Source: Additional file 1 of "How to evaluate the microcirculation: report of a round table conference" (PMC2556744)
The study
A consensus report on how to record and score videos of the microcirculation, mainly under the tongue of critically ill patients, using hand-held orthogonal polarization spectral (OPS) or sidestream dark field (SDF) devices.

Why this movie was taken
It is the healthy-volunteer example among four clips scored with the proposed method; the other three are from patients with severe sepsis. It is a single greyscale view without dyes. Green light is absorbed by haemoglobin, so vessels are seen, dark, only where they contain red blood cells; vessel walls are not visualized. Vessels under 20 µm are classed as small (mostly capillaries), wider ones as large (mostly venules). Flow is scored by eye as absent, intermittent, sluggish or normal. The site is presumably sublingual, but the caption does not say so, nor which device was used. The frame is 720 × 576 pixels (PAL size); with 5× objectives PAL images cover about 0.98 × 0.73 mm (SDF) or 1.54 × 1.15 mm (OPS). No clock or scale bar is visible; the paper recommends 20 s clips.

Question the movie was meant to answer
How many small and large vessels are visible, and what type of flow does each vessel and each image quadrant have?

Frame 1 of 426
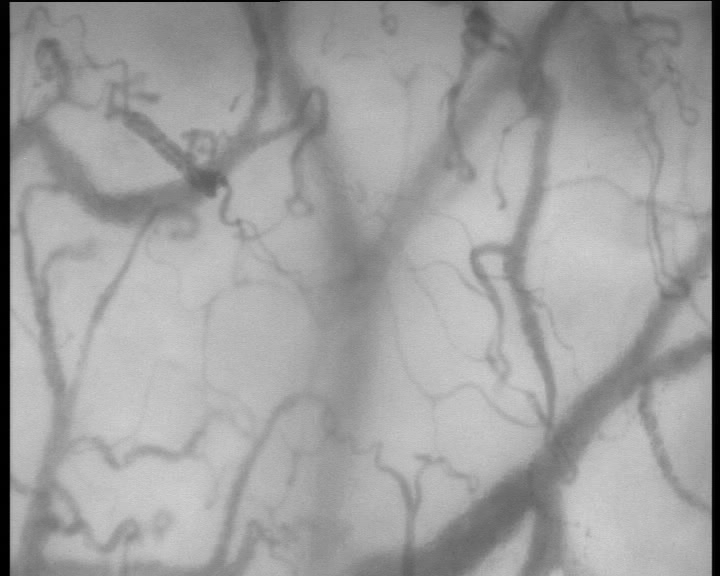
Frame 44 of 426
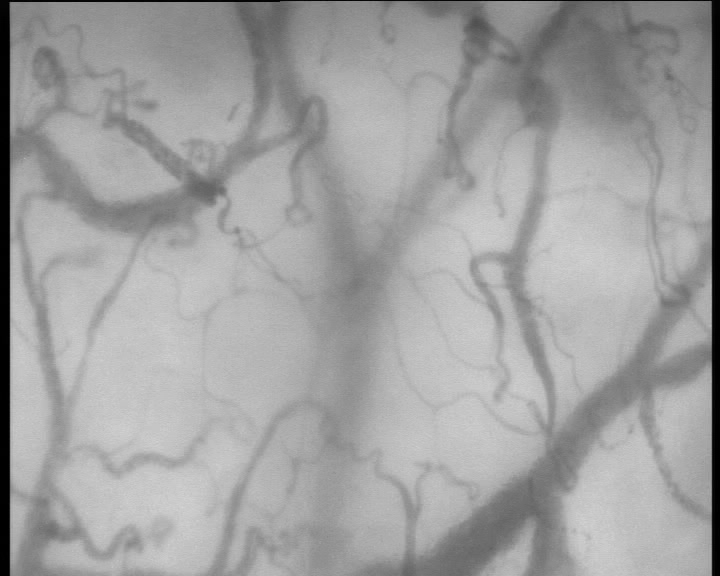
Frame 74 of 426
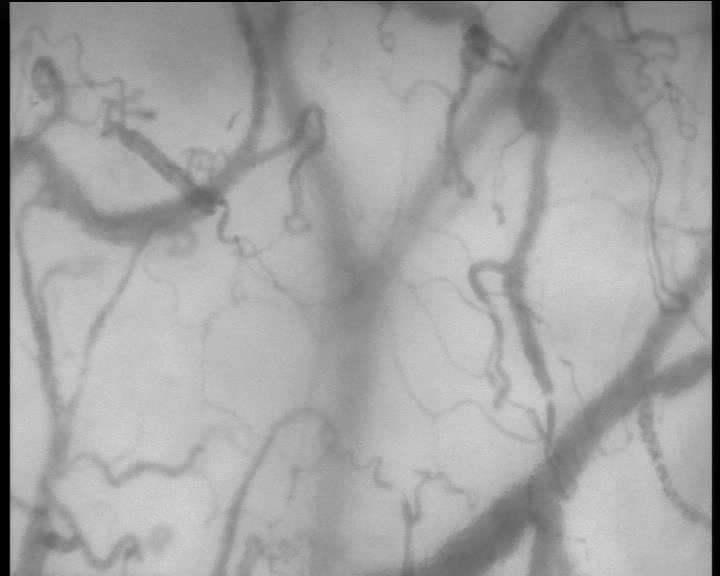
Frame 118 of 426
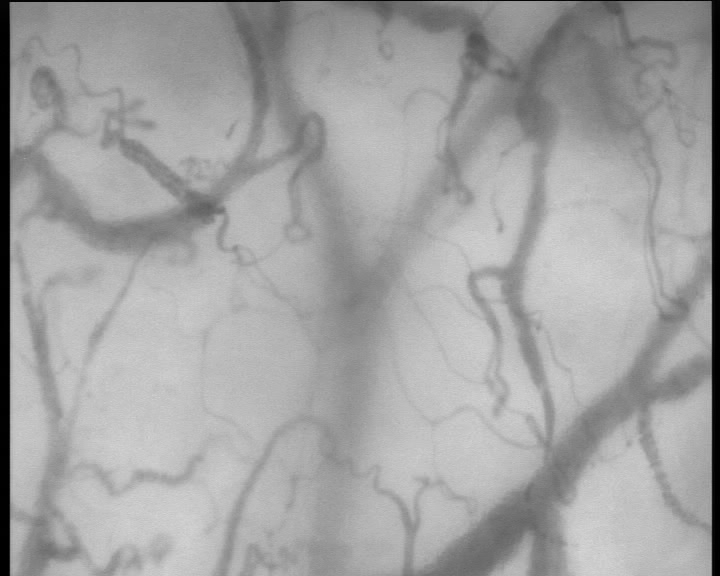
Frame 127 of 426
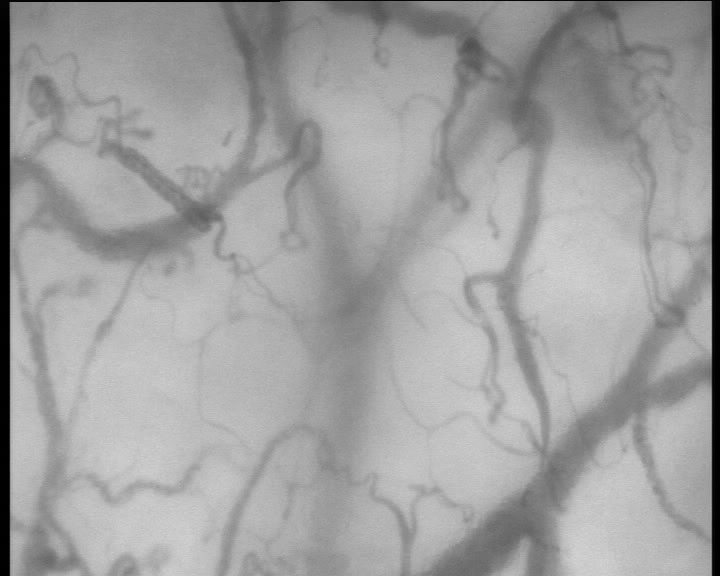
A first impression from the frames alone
About four red-cell gaps per second leave one narrow origin, probably too many for most of them to be white cells. The notes count about 70 travelling gaps in 17 s. Rough estimate: a lumen of about 10 µm carrying blood at about 0.7 mm/s (SDF-sized field), with an ordinary white-cell count of about 7,000 per µl, should pass only about 0.4 white cells per second. An OPS-sized field raises this to perhaps 1–2 per second. Most gaps would then be plasma made by uneven cell sharing where several fine feeders meet, with a minority of white cells. This narrows the notes' open choice between plasma and white cells. The diameter is estimated by eye and the volunteer's white-cell count is unknown.

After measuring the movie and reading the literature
Frequent red-cell gaps in one narrow vessel
In a healthy person's clip, gaps in the stream of red cells pass through one narrow vessel about two to three times a second, probably more often than an ordinary white-cell count would supply, but 21 of 26 isolated gaps have denser red cells behind them, as white cells do, so what fills each gap is not settled.

The decisive tests cannot be run on this file: the volunteer's white-cell count, labelled cells and the exposure time are missing. What fills each gap is therefore untested.

What is seen is clear. Red cells make the vessel dark, and bright gaps enter the narrow end and slow as the vessel widens. A count along their trajectories gave 56 and 46 events at two middling thresholds in 426 frames, against 14 and 4 when frames were shuffled, leaving 42 at both, about 2.5 per second at an assumed 25 frames per second. The strictest threshold gave 27, or 1.6 per second. Four per second is not supported, because counts near 70 come with nearly as many control events.

The captions let the scale be recovered: their scores imply about 5 mm of scoring line, fitting an SDF field and not OPS. With the measured lumen and speed, 7,000 white cells per microlitre would send 0.55-1.1 cells per second, and 4,000-11,000 would send 0.32-1.7, perhaps 2.1 for the fastest speeds. The central gap count is thus about two to five times the central expectation, but the strictest count could be met by a high white-cell count.

That makes an excess likely, not proven. The next step, that most gaps are plasma, met a partly contrary result. In 21 of 26 isolated gaps the flow was denser behind than ahead (p=0.0005-0.002), and in 19 of 25 with a wider window. This resembles the red-cell pile-up behind white cells described in PMC5871877. Yet only about 30% show a marked train, deeper gaps do not have denser trains, depletion ahead is slight or absent, and no two classes appear. The 34 clustered events were not tested.

Origin was examined in the neighbouring vessels. Gaps in feeder A lead the taper by about three frames, and all 19 strong ones in its middle were followed by a taper event (null mean 62%). Feeder B gives a mixed result: no significant continuous correlation, but 16 of 18 strong gaps followed. The trunk below the junction also leads, by two frames and then one. Many gaps therefore exist before the junction, which weakens the idea that the meeting of feeders makes them.

Gaps recur clearly in one vessel of one of three septic clips (18 events against 1-2 in controls), weakly in another, and could not be tested in the third.

A mixture of white cells and plasma is the best reading, about 65%. The source text and its three figures report no gap count in what I read. Gap counting and its plasma ambiguity are known; what is left is one vessel's count set against a white-cell budget.

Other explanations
(a) Mostly plasma, minority white cells (first reader): about 30%, a sub-case of the mixture. For: rate. Against: denser flow behind 21 of 26 isolated gaps.
(b) Nearly every gap has a white cell: about 25%. For: that asymmetry; cell-scale gaps. Against: rate at the central count; no link between depth and train; moderately variable lengths; weak or no downstream depletion. A high count, wider lumen or local enrichment could rescue it.
(c) Almost all plasma, trains from alternating rich and poor inflow: about 8%. Against: systematic gap-first, dense-after order.
(d) Artefact: <2%. No duplicates, registered, speed follows width, direction test passed.
(e) A separate question, OPS scale, would give 2.2-4.3/s at 7,000/ul and remove the excess: about 5%; against it are caption arithmetic and the Figure 1 bar (about 14 px for 20 um in 600 px), although Figure 1 shows file 4.

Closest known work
Nearest opened: PMC5871877, moving absorption gaps in human nailfold capillaries counted as white-cell proxies; it reviews upstream red-cell pile-up and labelled-cell confirmation and names confusion with 'mere pockets of plasma'. Same: gap counting on space-time maps and the ambiguity. Differs: nailfold capillaries, no flow-rate measurement.
PMC10587353 (opened): human oral mucosa, resolves white cells from the plasma gap in front of them. Differs: phase contrast.
Openings seen in search only: PMC7763965 (automated nailfold counting), PMC6164176 (rolling sublingual white cells by SDF), PMC10385109 and PMC5114676 (red-cell partition in microchannels).
Left as new: one vessel's gap count set against a flow-based white-cell budget.

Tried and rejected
My first draft said feeder A leads by one frame and that feeder B shows no lead; both are corrected here. Feeder A gaps lead the taper by about 3 frames (r 0.26-0.30, null 0.12-0.13); 19 of 19 strong mid-A gaps were followed by a taper event (null mean 0.62, 97.5% 0.79), and 13 of 14 near the junction (0.93 against 0.86). Feeder B: no significant continuous correlation (r at most 0.13, null 0.11-0.14), but 16 of 18 strong gaps were followed (0.89 against 0.78) and 13 of 15 in another segment (0.87 against 0.81). B leads A by a frame (r=0.50), so they may share a source. The trunk below the junction leads by 2 frames (r=0.33, null 0.11), then 1 frame nearer the taper (r=0.46, null 0.14). Only 33-47% of taper events were preceded by a strong feeder gap (null means 19-26%). All a check. The three-frame delay from A is longer than a direct path would need at 25 px/frame, so the connection is unresolved.
Interval CV 0.60-0.66 is undecided because of detector dead time. Gap length against speed cannot separate cells from plasma without exposure time. A slow body in file 2, consistent with a rolling white cell (1.33 px/frame, FWHM 10-14 px, depth 0.36), overlaps gap length. The s=95 asymmetry test failed on a code error and was not repeated; checks gave no result.

